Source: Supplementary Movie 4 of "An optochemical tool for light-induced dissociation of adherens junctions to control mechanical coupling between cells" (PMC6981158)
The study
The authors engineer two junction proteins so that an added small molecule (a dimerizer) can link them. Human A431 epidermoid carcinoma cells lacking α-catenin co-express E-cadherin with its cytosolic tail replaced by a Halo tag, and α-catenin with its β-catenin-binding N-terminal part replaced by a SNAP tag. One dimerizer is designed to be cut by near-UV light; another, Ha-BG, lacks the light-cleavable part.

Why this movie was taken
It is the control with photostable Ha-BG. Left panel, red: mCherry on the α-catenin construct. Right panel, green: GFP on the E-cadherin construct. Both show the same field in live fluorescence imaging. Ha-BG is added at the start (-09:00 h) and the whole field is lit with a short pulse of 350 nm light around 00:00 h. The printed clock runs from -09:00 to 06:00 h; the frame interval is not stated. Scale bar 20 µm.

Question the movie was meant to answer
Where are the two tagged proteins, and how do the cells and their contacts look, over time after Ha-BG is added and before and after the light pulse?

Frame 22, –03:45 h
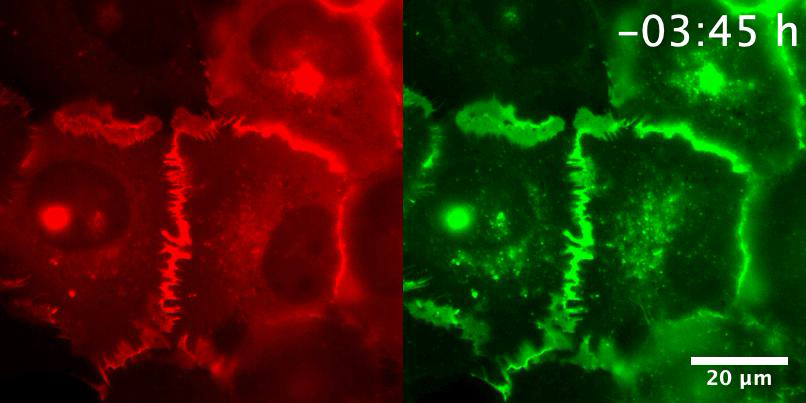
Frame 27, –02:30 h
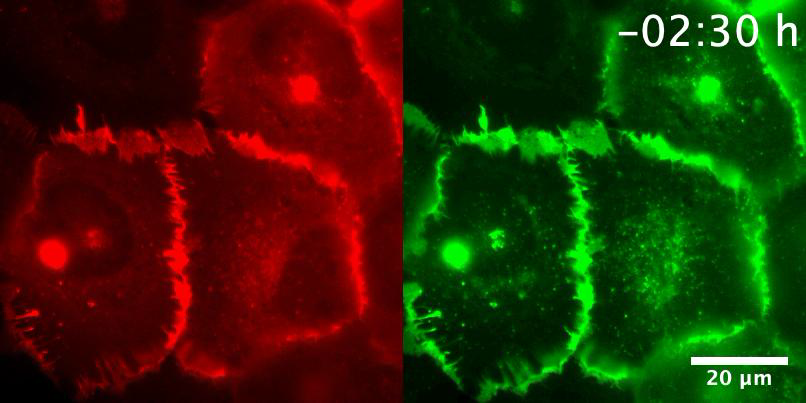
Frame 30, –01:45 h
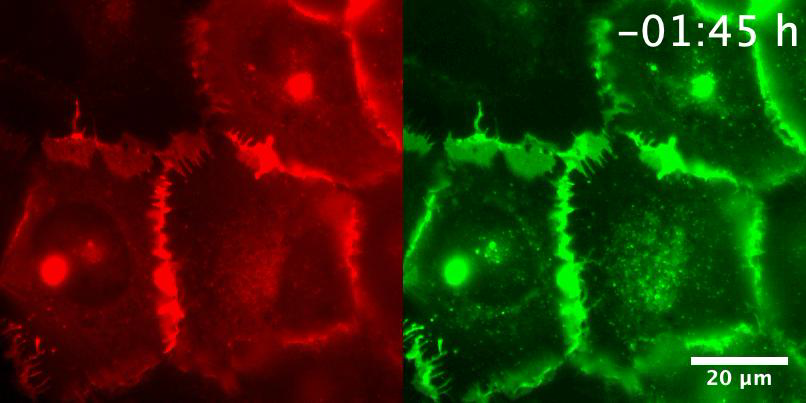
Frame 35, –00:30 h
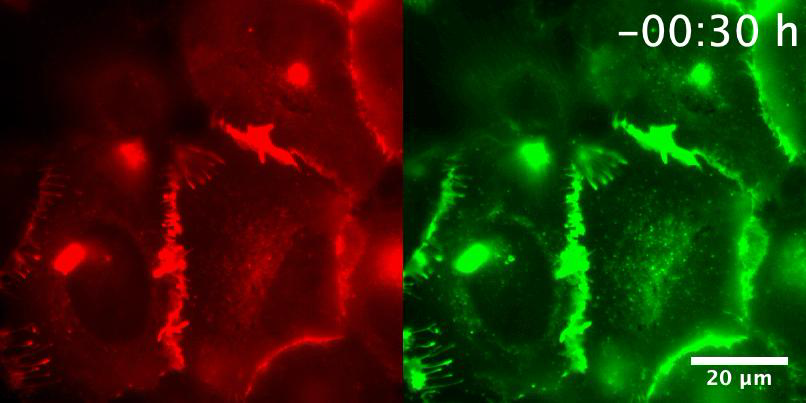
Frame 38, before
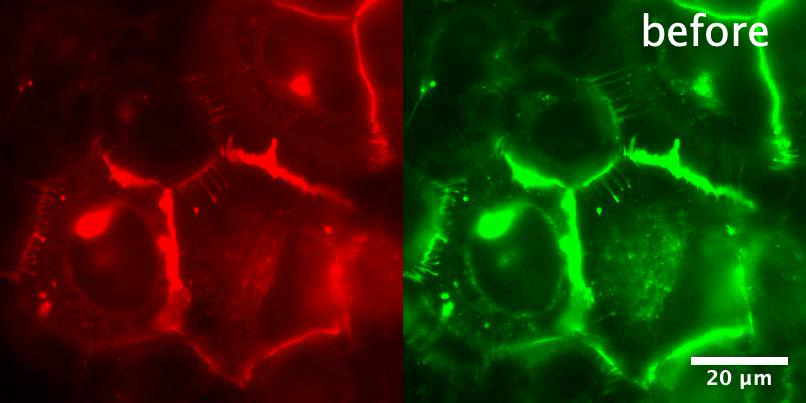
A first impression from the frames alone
A single long-lived needle with a bulb at its tip, carrying both proteins, projects from a smooth junction sheet into the neighbouring cell. Seen: from about -02:45 a short spike rises from the cadherin sheet into the dim cell's area. It becomes a pin of several µm with a bright tip by -02:15 to -01:15, and shortens at -01:00 as the dim cell rounds. Both proteins are visible along it. It lasts at least 1.5 h at one site, unlike the flickering spikes of the central contact, and the notes do not mention it. Similar threads with dots at their ends occur at the left cell's lower outer edge and, in frame 38, below the rounded cell's border, where one dot looks detached. Inference: it could be a double-membrane invagination pulled into the neighbour, with the bulb as a step toward trans-endocytosis of bridged junction, or a tether or retraction fibre. A covalent bridge that cannot let go of α-catenin might favour tearing out whole junction pieces.

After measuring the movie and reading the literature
A long-lived needle beside a cell contact
One thin needle carrying both engineered junction proteins stood out from a single cell contact, over the outline of the next cell, for about an hour and a half, probably as a thread drawn out while the contact edge shifted away; nothing was seen to be released from its tip.

What could not be tested comes first. The movie has no depth, no actin label, and the same tags in every cell. Whether the needle enters the neighbour, how many membranes it has and which cell made it cannot be settled here.

What is seen is one needle. On the border between the left central cell and a dim cell above it, a thin spike rises from a flat patch of E-cadherin and α-catenin. It is present in seven of seven frames, from -02:30 to -01:00 h, after a blunt bump at the same site. It reaches about 6 to 7.6 µm and both proteins follow it within a pixel in all seven frames. Its base keeps nearly the same place along the sheet, even when sheet and needle shift together, so I take it as one object, though frames are 15 minutes apart.

The bulb is weaker than described: a clearly brighter outer end appears in three of seven frames and is barely wider than the stem. Nor is the shape peculiar to this spot. Fans and dot-ended threads occur at other borders of this movie and in Movie 3 with the cleavable linker before light.

How does it lengthen? First the tip advances. After that, most of the net gain comes from the base moving away: 25 px against 8 px for the tip between frames 27 and 32, while the whole sheet moves the same way. This contradicts my earlier statement that the border was not withdrawing. A thread drawn out and held at its far end, a retraction fibre or tether, is now my first choice (about 45%). An engulfed cadherin finger as in endothelium remains possible (about 30%), as does an ordinary filopodium passing over or under the neighbour (about 20%). Drift could not be removed reliably, so these motions are in image coordinates. The needle shortens as the dim cell rounds, a coincidence in time in one event; rounding begins about 45 minutes after the needle appears.

Trans-endocytosis is not supported: no release from the one needle, and one detached-looking dot near the fan could not be followed. A role for the uncleavable bridge is untested, and spikes exist without any linker in the paper's own Fig. 2.

The paper describes fringed contacts and tethers, not this needle; its figure of this movie skips these hours. E-cadherin-anchored tethers and cadherin fingers are known. What remains is a single timed example in a synthetic-junction A431 cell, of modest interest.

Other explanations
(a) Cadherin finger, a double-membrane protrusion pressed into the neighbour, about 30%. For: tip advance in 27-28; it lies within the dim cell's projected outline, as the red beside it (20-31) is near the dim cell body (21-34) through frame 32. Against: that test is weak, because the darkest percentile is already 14-16 in frames 30-32 and haze could contribute; later lengthening is by the base moving; no depth data. 
(b) Ordinary filopodium over or under the neighbour, not adhesive, about 20%. For: GFP spikes of similar look exist at the start of this movie (frames 1-6 as supplied) and fixed A431 and MDA-MB-468 cells without dimerizer show cadherin or actin spikes (Fig. 2). Against: 1.5 h at one place on the sheet. 
(c) Step toward trans-endocytosis of bridged junction, about 5%. For: bright end in 3 of 7 frames, one separated-looking dot elsewhere. Against: 0 of 1 release, needle shortens instead. 
(d) Display or compression artefact: rejected as cause; two channels, seven frames. 
(e) The covalent, uncleavable bridge as cause: untested and not favoured, as threads occur with the cleavable linker and spikes without linker.

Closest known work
Nearest opened: PMC13404086 (passages): endothelial VE-cadherin fingers, double-membrane tubes from a leader cell wrapped by a follower, by electron microscopy. Same: one-sided, cadherin-filled tubes at a contact. Differs: endothelium, native cadherin, membranes resolved. It cites Hayer et al. 2016 (PMC6159904), which I could not open. PMC5862898 (passages): single-cell membrane tethers attached to neighbours by E-cadherin in 4T1 cells; close to my best explanation, but between separated cells. PMC8110786 (passages): asymmetric VE-cadherin junctions under pull. PMC3946293 (passages): VE-cadherin trans-endocytosis proven with two tags; E-cadherin only suggested. PMC10104879 (passages): mitotic cells and retraction fibres held on matrix. What is left as new: only one timed example in A431 cells with a synthetic cadherin-catenin bridge.

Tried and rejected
Withdrawn from my first version: that the border was not withdrawing and that the needle preceded rounding by 1.5 h. The sheet moved 29 px and dim-cell brightening starts at frame 30, about 45 min after the needle appears. Drift correction: failed, local shifts disagree between regions (errors 0.15-0.46), so no claim of a fixed tip. Tip-to-stem red/green ratio: tip redder in 7 of 7 frames, slightly in frame 27 (1.01 vs 1.00) and strongly in 29 (1.38 vs 0.86); not interpreted because of display scaling, clipping and red compression ringing. Release of a bulb, frames 34-42: none traced. Spike mask: misses the needle at 27 and 33, so other short spikes may be missed too. Literature searches on E-cadherin trans-endocytosis, embedded filopodia, junction uptake and A431 spikes: no epithelial match.

